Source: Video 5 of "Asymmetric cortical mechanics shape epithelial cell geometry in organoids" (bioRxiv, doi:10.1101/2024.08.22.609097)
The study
The authors grow MDCK (dog kidney epithelial) cysts, a single layer of cells around a fluid-filled lumen, in Matrigel. They measure the actin and myosin cortex on the apical (lumen-facing), basal (outer) and lateral (cell-cell) sides, and compare cell shapes with simulations.

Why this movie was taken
It is one of three laser ablation movies, one per side; this one is for the lateral cortex. Cells in 5-day-old cysts stably express actin-GFP (grey), which reports actin. A pulsed 800 nm laser cuts the cortex; no drug is used. Three panels are stacked, apparently three separate examples. The clock runs from 0 to 9360 ms over 40 frames, about 0.24 s apart. Scale bars 5 µm. The cut sites are not marked, and it is not stated whether 0 ms is before or after the cut.

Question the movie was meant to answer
How does the lateral cortex respond to a local laser cut, and what does this say about its mechanical state?

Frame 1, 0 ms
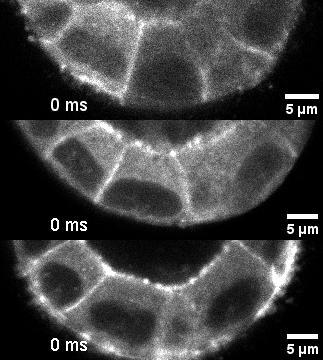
Each panel shows part of an MDCK cyst wall, one cell layer thick, whose apical sides enclose the fluid-filled lumen and whose basal sides face the Matrigel. Under each membrane lies a cortex of actin filaments, which myosin II can pull taut. At a lateral contact, two neighbouring cortices lie back to back, coupled by cadherin adhesions and too close to resolve, so a single actin-GFP line reports both. Apical and basal tension, lateral tension, adhesion and lumen pressure together set cell height and width.

The laser tests whether the lateral cortex carries tension. If it does, the severed ends should spring apart within seconds, at an initial speed set by tension relative to viscous drag; a slack cortex would barely open.

For now the layer looks intact. The clearest lateral contacts run unbroken and fairly straight from lumen to basal surface, which fits tension but does not prove it, since balanced pressure between neighbours would also keep them straight. Actin is beaded and dense apically and patchy basally, while the cytoplasmic haze is probably largely unpolymerised actin, weaker in the nuclei. Cells differ in brightness, probably through uneven reporter expression, so intensity cannot be read as tension. I see no wound, so any cut has yet to come or has left no visible gap.

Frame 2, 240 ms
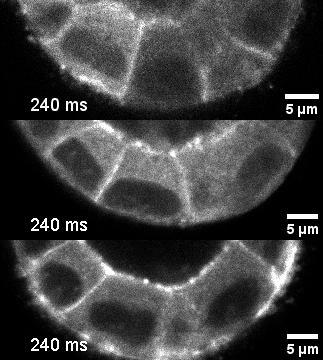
The cyst wall holds still over this quarter second. The clear lateral contacts stay continuous, with their apical and basal ends in place, and the lumen outline and nuclei keep their shapes. The small differences in actin-GFP along the contacts are no larger than frame-to-frame noise, so I do not read them as actin loss or a cut.

This stillness suggests that cortical tension, adhesion and pressure are balanced on this timescale. In other cells, cortical actin typically turns over in seconds to tens of seconds, so its filaments would have had little time to remodel visibly. Recoil after cutting a tense cortex is usually fastest at first. With no severed ends moving apart, the simplest reading is that the cut has not yet happened, although a cut in a nearly slack lateral cortex could look much the same.

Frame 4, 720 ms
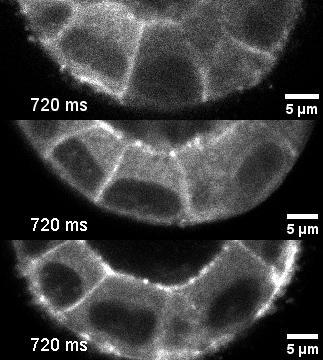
The cyst wall is still in mechanical balance, with no sign of a wound response at 720 ms. The clear lateral contacts run unbroken from lumen to basal surface and none has bent, shortened or parted. Their junctions with the apical and basal cortex have not moved, and the nuclei beside them have not shifted, as they might if a neighbouring contact gave way. Actin-GFP along the contacts brightens and dims slightly in places, but reverses from frame to frame, so I see neither actin loss nor recruitment.

The longer stillness makes a cut to a strongly tensed lateral cortex before 0 ms less likely, unless its recoil was already over, and the unbroken lines argue against that too. It still cannot separate an uncut cortex from one cut under little tension. It does give a useful baseline: the layer drifts little on its own, so a later sustained gap or displacement could be credited to the laser.

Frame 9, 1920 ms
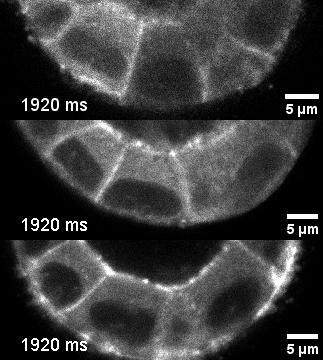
The cyst wall remains in mechanical balance through 1920 ms: no lateral contact visibly recoils, and none buckles or loses a stretch of actin. Each clear contact still joins the apical and basal cortex at the same points, and neighbouring nuclei and the lumen outline keep their shapes. The bright apical actin clusters also stay put, so the cortex shows no visible flow toward or away from a wound. Small changes in actin-GFP brightness remain within the frame-to-frame flicker and do not indicate filament loss or repair.

Nearly two seconds is long enough for a strongly tensed cortex to show recoil in many other cells, so a cut already made would point to low lateral tension, or to strong drag or adhesion holding the cut ends in place. With no visible lesion, though, the cortex may simply be uncut, and this stillness cannot yet measure its tension.

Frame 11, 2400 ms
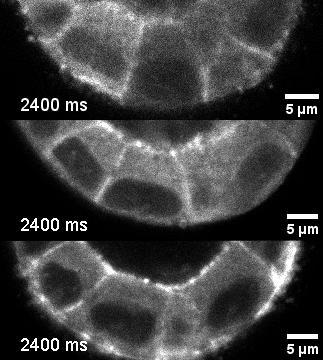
The laser has now cut the lateral cortex in all three cysts. Between 2160 and 2400 ms one contact in each loses actin partway along its height, leaving clear gaps of roughly 2–3 µm in the middle and bottom cysts and, beside the brightest cell in the top cyst, a more ragged break with a bead of actin left inside. Such sudden, local loss fits ablation rather than filament turnover. The layer also brightens briefly, as it did when imaging began, so imaging may have paused for the cut and the true interval could exceed 0.24 s.

The damage is felt beyond the cut. The apical junctions of the cut contacts jump toward the lumen by about 0.05–0.15 µm while the basal junctions barely move, so the cells become slightly taller. In the bottom cyst the nucleus beside the cut is suddenly dented by about 0.35 µm on its apical-facing side, probably by a pressure pulse or by cytoplasm shifting as the cortex gave way.

The jump suggests that the contact was pulling its apical junction basally, though only weakly. The gap itself could combine destroyed or bleached actin with fast recoil, and one post-cut frame cannot separate them. Continued movement would support tension.

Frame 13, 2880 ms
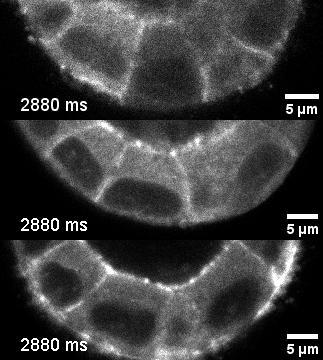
The severed lateral cortices are nearly at rest half a second after the cut appeared. From 2400 to 2880 ms the gaps stay close to 2–3 µm and no fast recoil follows. The apical junctions keep the small shift toward the lumen that came with the cut, leaving the cut contacts about 0.1 µm longer than before, while their basal junctions hold still.

The nucleus in the bottom cyst remains dented on its apical-facing side. A dent that outlasts the cut by several frames is not just a flash artefact; it shows that the cytoplasm or cytoskeleton around the nucleus was displaced and is returning slowly.

A small, quickly finished displacement is what modest lateral tension would produce, although strong drag or adhesion to the neighbour could also restrain the ends.

Cytoplasmic actin-GFP haze continues across most of each gap, so the laser has probably removed or bleached cortical filaments without leaving a large void between the cells. Because bleaching can also leave a gap, loss of signal alone does not prove mechanical severing. No actin build-up marks repair yet.

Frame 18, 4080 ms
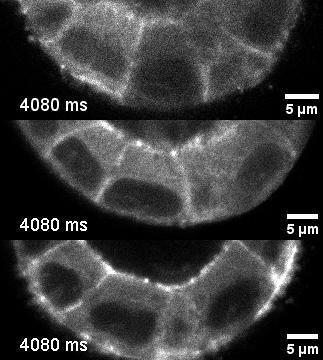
The cut lateral cortices move only slightly almost two seconds after the cut. The gaps in the middle and bottom cysts are still 2–3 µm across. In the middle cyst the contact has lengthened a little further, to about 0.1 µm more than before the cut, because its apical junction creeps toward the lumen while its basal junction stays put; the top and bottom contacts hold similar small extensions.

This slight growth in height is what should follow if a lateral cortex that had been drawing the apical and basal surfaces together is interrupted. Its small size, about 1–2% of cell height, points to weak lateral pull or to firm anchorage at the membrane and the neighbour's adhesions.

The nucleus in the bottom cyst is rounding up again: roughly half of its dent has gone. Recovery over about a second or more suggests viscoelastic relaxation of the nucleus and the material around it.

No actin line has reformed in the gaps. Unpolymerised actin-GFP probably diffuses in within a second or so, whereas rebuilding filaments takes longer, so this absence does not yet separate ablation from bleaching.

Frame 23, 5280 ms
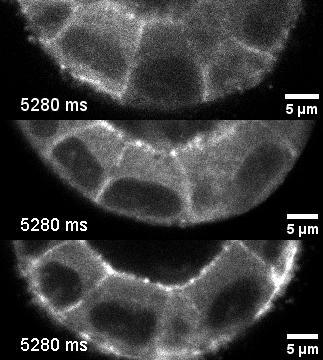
The cut cells keep yielding slowly, about 3 s after the laser hit. In the top and middle cysts the apical junction of the cut contact has crept further toward the lumen, so the contacts are now about 0.15–0.2 µm longer than before the cut; the bottom contact is about 0.14 µm longer. The basal junctions remain in place, perhaps because they are anchored to the matrix. The gaps widen only slightly, and neither contact rebuilds its actin line.

The nuclear dent in the bottom cyst has mostly filled out, so the cell's interior is settling while its height still drifts.

The top cyst adds a clue about the membranes: its bright cell keeps a sharp brightness step against the dim cell across the damaged contact. If the cut had opened a wide passage between them, unpolymerised actin-GFP should have begun to mix within seconds. The two plasma membranes have therefore probably stayed closed or resealed, though a tiny leak could escape notice. Intact, adhering membranes could hold back the cut ends, so slow, slight lengthening may understate the tension that was there.

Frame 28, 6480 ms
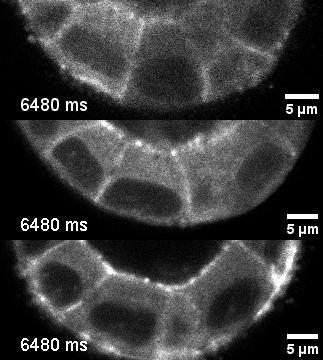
The apical surface is still giving way slightly, about 4 s after the laser hit. A lateral cortex under tension pulls on the apical cortex where they meet, so cutting it should let that junction shift toward the lumen, and this is what happens: the contact in the top cyst is now about 0.3 µm longer than before the cut, and those in the middle and bottom cysts about 0.17 µm, with the basal junctions hardly displaced. The shift is small compared with a cell height of roughly 9–11 µm, which fits a lateral pull that is present but weak beside apical tension and lumen pressure. Slight swelling of the injured cells could push the same junctions inward.

The motion is shared beyond the cut line. In the middle cyst the uncut contact on the far side of the cut cell lengthens as well, so the cell's apical surface rises as a unit rather than the cut ends alone springing apart.

The dented nucleus in the bottom cyst has regained its outline. No actin or bright rim gathers at the cut ends. In other cells, contractile wound repair usually takes tens of seconds or longer, so its absence here does not show that the cells cannot repair.

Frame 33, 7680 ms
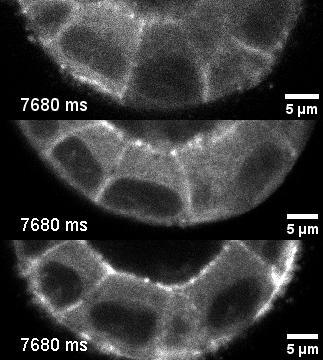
The cut cells are close to rest about 5 s after the laser hit. The extended contacts keep their added length, about 0.2–0.3 µm, and change little over this second; the gaps remain only a few tenths of a micrometre wider than when they appeared. Faint actin signal comes and goes near the stub ends in the middle cyst, but it does not build up from frame to frame, so I do not read it as repair.

Inside the middle gap lies a small patch that is darker than the cytoplasm on either side. It excludes actin-GFP, so it may be a tiny vacuole or bubble left by the laser, or a membrane fold; this movie cannot say which. Beside it the two nuclei keep their shapes, so neither cell is bulging far into its neighbour. The remaining membranes, adhesion and similar pressures on both sides probably hold the boundary in place.

Low, but not zero, lateral tension fits best. This movie alone gives no scale for "low"; the matching apical and basal cuts, made under similar conditions, are needed for that.

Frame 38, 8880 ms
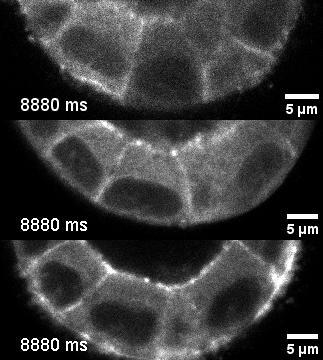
The cut lateral contacts have lengthened a little more, about 6.5 s after the laser hit: the top one is now nearly 0.4 µm longer than before the cut, and the middle and bottom ones about 0.2 µm. The apical stubs travel with their apical junctions, while the basal junctions stay put, so the opening is carried mainly by the apical side.

The stubs themselves show no lasting brightening. If myosin were still contracting them strongly, their actin should become denser as they shorten toward their anchors. Instead they dim gradually with the rest of the cell, so there is little sign of active contraction after the cut. That fits low lateral tension, although adhesion to the neighbour could still oppose contraction.

The lost actin has not returned. In the study's own bleaching movie, one lateral contact regained about a quarter of its actin line within 7 s. Without comparable recovery here, simple bleaching of intact, turning-over filaments becomes less likely, although that comparison rests on one contact.

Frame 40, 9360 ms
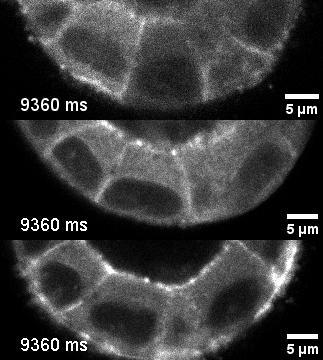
The cut cells end the movie slightly taller and unrepaired, about 7 s after the laser hit. The cut contact is longer than before the cut by about 0.4 µm in the top cyst and 0.2 µm in the middle and bottom ones, 2–4% of its height, almost all of it from the apical junction moving toward the lumen. The gaps in the middle and bottom cysts have widened by roughly 0.4 µm since they appeared. The apical stub in the middle cyst fades and sharpens from frame to frame but does not grow back.

Across all three cysts, actin is lost abruptly, a small displacement follows at once, and slow creep continues. The simplest reading is that the lateral cortex carries a weak pull between the apical and basal surfaces, so these cells probably hold their shape mainly through apical and basal tension, adhesion and pressure.

Swelling of the injured cells, slow focus drift, restraint by the neighbour, or recoil finished before the first post-cut frame could all alter this estimate. In the companion movie of apical cuts, uncut lateral contacts shortened slightly instead of creeping longer, so the lengthening seen here is not a general effect of the laser.

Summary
The MDCK cyst wall is a single layer of cells, shaped by actomyosin tension in its apical, basal and lateral cortices, adhesion between neighbours, and lumen pressure. From 0 to 2160 ms the layer was in mechanical balance: lateral contacts ran unbroken and their junctions moved by only a few hundredths of a micrometre. Between 2160 and 2400 ms the laser abruptly removed actin from one lateral contact per cyst, leaving gaps of roughly 2–3 µm, clean in the middle and bottom cysts and ragged in the top one. With the cut, the apical junctions jumped about 0.05–0.15 µm toward the lumen, and a nucleus beside the bottom cut was dented, recovering over about 4 s. Over the next 7 s the apical junctions crept further while the basal junctions stayed put, so the cut contacts ended about 0.2–0.4 µm longer, and the gaps in the middle and bottom cysts widened by roughly 0.4 µm. No actin line reformed. The layer therefore tolerated local loss of lateral actin with only a slight change in height, probably because apical and basal tension, adhesion and pressure still supported it.

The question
This movie answers partly. The lateral cortex responds to the cut with a small immediate displacement and slow creep, not with strong recoil: contacts are continuous at 2160 ms, interrupted at 2400 ms, and only slightly wider open at 9360 ms. The simplest reading is low but non-zero lateral tension. In the companion basal-cut movie, two clear gaps widened by about 0.5–0.8 µm over the same time, somewhat more than here, and the supplement also ranks the basal cortex as more tensile than the apical and lateral ones. Pure bleaching is less likely, because actin did not return, whereas one lateral contact in the bleaching movie regained about a quarter of its line within 7 s. Recoil before the first post-cut frame, possibly hidden by a pause in imaging, restraint by the neighbour, slow focus drift and swelling of injured cells remain possible.

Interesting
The nucleus beside the cut in the bottom cyst was dented by about 0.35 µm on its apical-facing side and rounded up by about 6 s on the clock (high confidence that it happened; cause uncertain). A pressure pulse from the laser or displaced cytoskeleton could do this. Cutting at different distances and powers, with a nuclear envelope marker, would test it.

In the middle cyst the uncut contact on the far side of the cut cell also lengthened, by nearly 0.2 µm (moderate confidence). Either the whole apical surface was released from lateral pull or the injured cell swelled. Three-dimensional volume imaging, with cuts after myosin inhibition, would separate these.

The bright cell in the top cyst keeps its sharp brightness step against its dim neighbour after the cut. The membranes between them probably stayed closed or resealed quickly (moderate confidence). A membrane marker and a small dye loaded into one cell would test this.

The basal surface bears spiky, patchy actin in the top and bottom cysts but is smooth in the middle one. The spikes might be protrusions or adhesions into the matrix, so basal mechanics may vary between cysts (difference clear, meaning uncertain). Staining for paxillin and laminin, with basal cuts in both types, would test this.

